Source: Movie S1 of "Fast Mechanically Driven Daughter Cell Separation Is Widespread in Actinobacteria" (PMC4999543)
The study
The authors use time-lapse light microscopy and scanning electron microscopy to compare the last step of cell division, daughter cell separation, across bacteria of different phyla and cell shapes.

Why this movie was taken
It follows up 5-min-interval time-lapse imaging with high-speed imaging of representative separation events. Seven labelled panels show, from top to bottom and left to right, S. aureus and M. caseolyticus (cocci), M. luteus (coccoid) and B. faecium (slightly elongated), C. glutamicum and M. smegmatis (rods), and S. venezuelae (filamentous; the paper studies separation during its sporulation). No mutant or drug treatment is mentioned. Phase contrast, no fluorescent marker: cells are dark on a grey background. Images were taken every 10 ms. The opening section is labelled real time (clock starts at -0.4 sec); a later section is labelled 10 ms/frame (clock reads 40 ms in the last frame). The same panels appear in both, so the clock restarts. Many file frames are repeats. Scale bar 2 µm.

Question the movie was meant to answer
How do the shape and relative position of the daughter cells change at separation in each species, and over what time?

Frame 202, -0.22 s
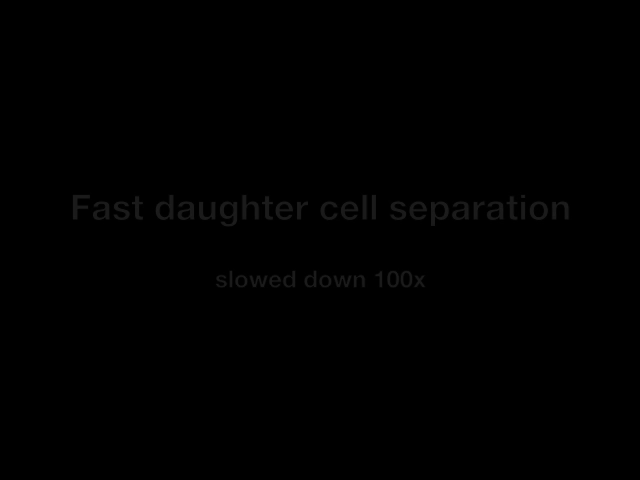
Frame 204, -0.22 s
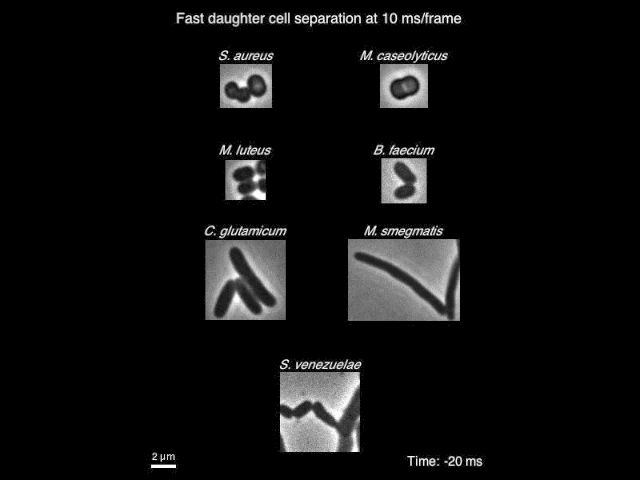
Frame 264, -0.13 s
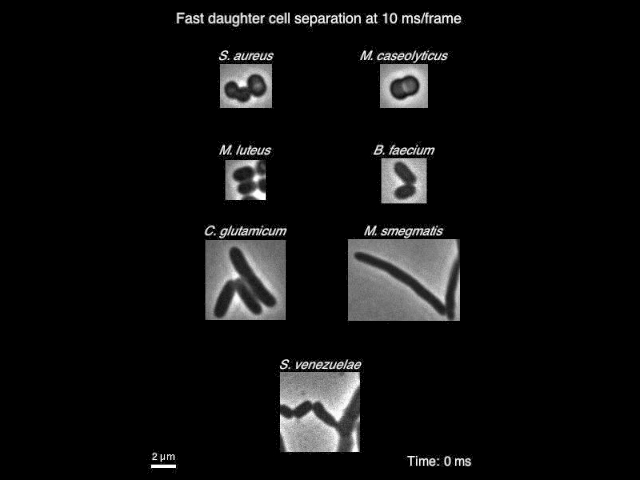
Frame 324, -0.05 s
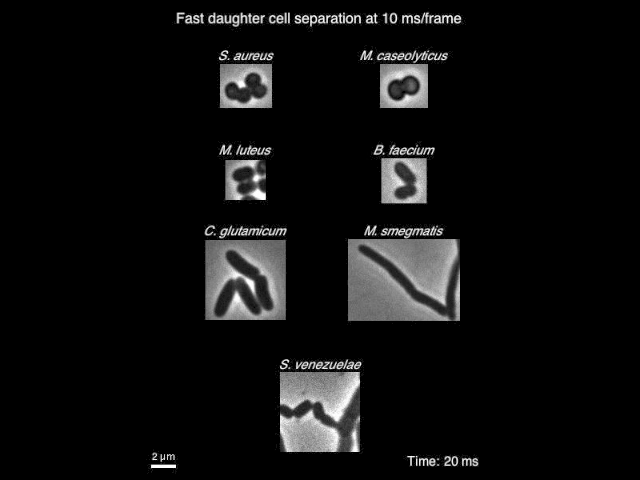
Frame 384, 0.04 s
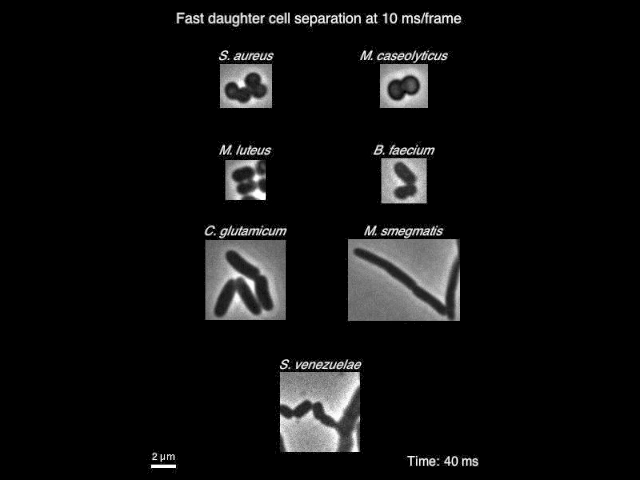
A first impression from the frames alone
M. smegmatis kinks past straight, then swings about halfway back within 20 ms. Seen: the rod is a smooth curve at 0 ms. By 20 ms it is kinked in the opposite sense, and by 30 ms the free end has reversed by roughly half its first swing. By 40 ms the pair is almost straight with a small notch, and in the real-time section it stays that way to 0.5 s. Established: at this size and speed drag swamps inertia, so a cell cannot coast past its resting position; the return needs a second force or a changed resting shape. Inference: one option is a two-stage break, in which a one-sided crack makes the daughters jackknife and the remaining hinge wall then tears or yields, removing the bias and letting them realign. Another is that the long daughter bends against drag while its junction snaps, then relaxes elastically. A third is that the neighbour at the short daughter's far end pushes it back. The background predicts a single jump to an angle, so a there-and-back motion is unexplained.

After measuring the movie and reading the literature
One snapped mycobacterial pair kinks, pauses, then realigns
In the one Mycobacterium smegmatis division filmed past 20 milliseconds, the two daughters folded by about 25 degrees, held that pose for roughly 15-20 milliseconds, then quickly swung most of the way back into line as the pair lengthened slightly; why is untested.

What is untested comes first: no wall was imaged, only one cell was filmed long enough, and the cause of its return motion is inferred.

Dividing Mycobacterium smegmatis usually ends with a snap that folds the rod into a V about a remaining strip of wall. The source paper describes this, and separately a 'straight' mode. The one M. smegmatis cell in this movie goes from the first towards the second.

Before separation the rod is gently curved and still. By 20 ms the junction has turned from -6 to +19 degrees and the free end has moved 0.63 um. The angle is +6 at 30 ms and +3 at 40 ms, then creeps to about -0.5 by 0.5 s, whatever threshold is used. It is not drift or editing: the neighbour shifts less than 0.2 pixel and none of the other six panels reverses.

The kinked pose was held. The blurred 10 ms image is about one third original and two thirds kinked; the 20 ms image is sharp; the 30 ms image is about one quarter kinked. That gives a pause of 15-20 ms if exposure filled the interval, then a fast return, either a jump or a short exponential. The long daughter keeps its own bend, so the change is at the junction. The pair lengthens by 0.07-0.09 um at the kink and another 0.11-0.13 um by 40 ms, and the notch at the junction deepens in both steps, so neither marks the second step alone.

I favour a one-sided crack, a hinge that then yields, and passive push-back by agarose, adhesion or the touching neighbour. Recoil with an intact hinge, helped by that neighbour, is the main rival; the neighbour's 13 nm displacement and recovery is near the measurement limit. Against any general rule, 0 of 4 pictured V events at 1-5 min intervals realigned, so this is an occasional course at most until more cells are filmed.

The paper contains the event without discussing it in the passages read. Fig. S1F shows the same cell and ends at the kinked image; Fig. S3B also ends at 20 ms. The remaining figures and supplements add nothing on it. The nearest other paper opened reports abrupt axial separation of about 100 nm in mycobacteria, without a fold and return in the passages read. Odermatt et al. was not available. Isolated cells at 1 ms or faster with a wall label would decide.

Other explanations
1. Recoil of neighbour or agarose with hinge intact (0.27). For: the short daughter abuts a neighbour that shifts about 0.16 px (13 nm) when kinked and is back by 40 ms, near the limit and possibly halo bias; the free-standing V pairs in Fig. 1 and S3A persist. Against: overdamped recoil should start at once, but the kinked pose was sharp and held; further lengthening is not predicted.
2. Slip of adhesion or release of septal/mycomembrane glue as the second event (0.18). For: the paper finds adhesion and confinement favour the straight mode. Against: nothing direct; not separable here.
3. Long daughter bent against drag and relaxed (0.03). Against: bend constant within about 1 deg.
4. V rolled out of plane (0.04). Against: bend and sharpness hold and the pair lengthens.
5. Drift, blending or splicing (0.03). Against: neighbour shift at most 0.16 px, no reversal in six panels, same blurred 10 ms image in Fig. S1F, and the real-time section gives the same end pose.
6. Inertial overshoot: excluded by established low-Reynolds physics and the held pose.

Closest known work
NEAREST OPENED: PMC4999543 (source): same cell and movie; V and straight reported as separate outcomes depending on confinement and adhesion. Left as new: in one cell, a held V followed within about 10 ms by near realignment and further lengthening.
PMC6978421 (Hannebelle et al. 2020, passages opened): AFM shows mycobacterial siblings abruptly snapping apart by about 100 nm; same order as the lengthening here. No fold-then-return in the passages read.
Odermatt et al., Nature Physics (cited in it as showing millisecond division from septal stress plus hydrolysis): my search did not find it, not opened; the likeliest place for a related event.
PMC4864021, recalled as the S. aureus popping paper: not in the open collection.
PMC3989709 (word search only): no match for snapping, V-shape, hinge or tear.
Ten searches showed no title or opening describing a reversal after snapping.

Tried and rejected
Blending or duplicates: holds are exact repeats and the blurred frame is in Fig. S1F. Drift: neighbour registration under 0.2 px. Daughter bending and out-of-plane roll: bend and sharpness constant. Steady sweep in blurred frames: rms about 19 against about 4. Threshold and blur dependence: angle, bend and length steps hold at all eight settings. Withdrawn after a check: my draft claim that the notch appears only with the return. Not rejected: a short exponential return after the pause (about 2.5 ms). Unmeasured: the 'straight' event in Fig. S3B looks lighter and slightly displaced at 10 ms, by eye only. Reversal in other species: none of six.

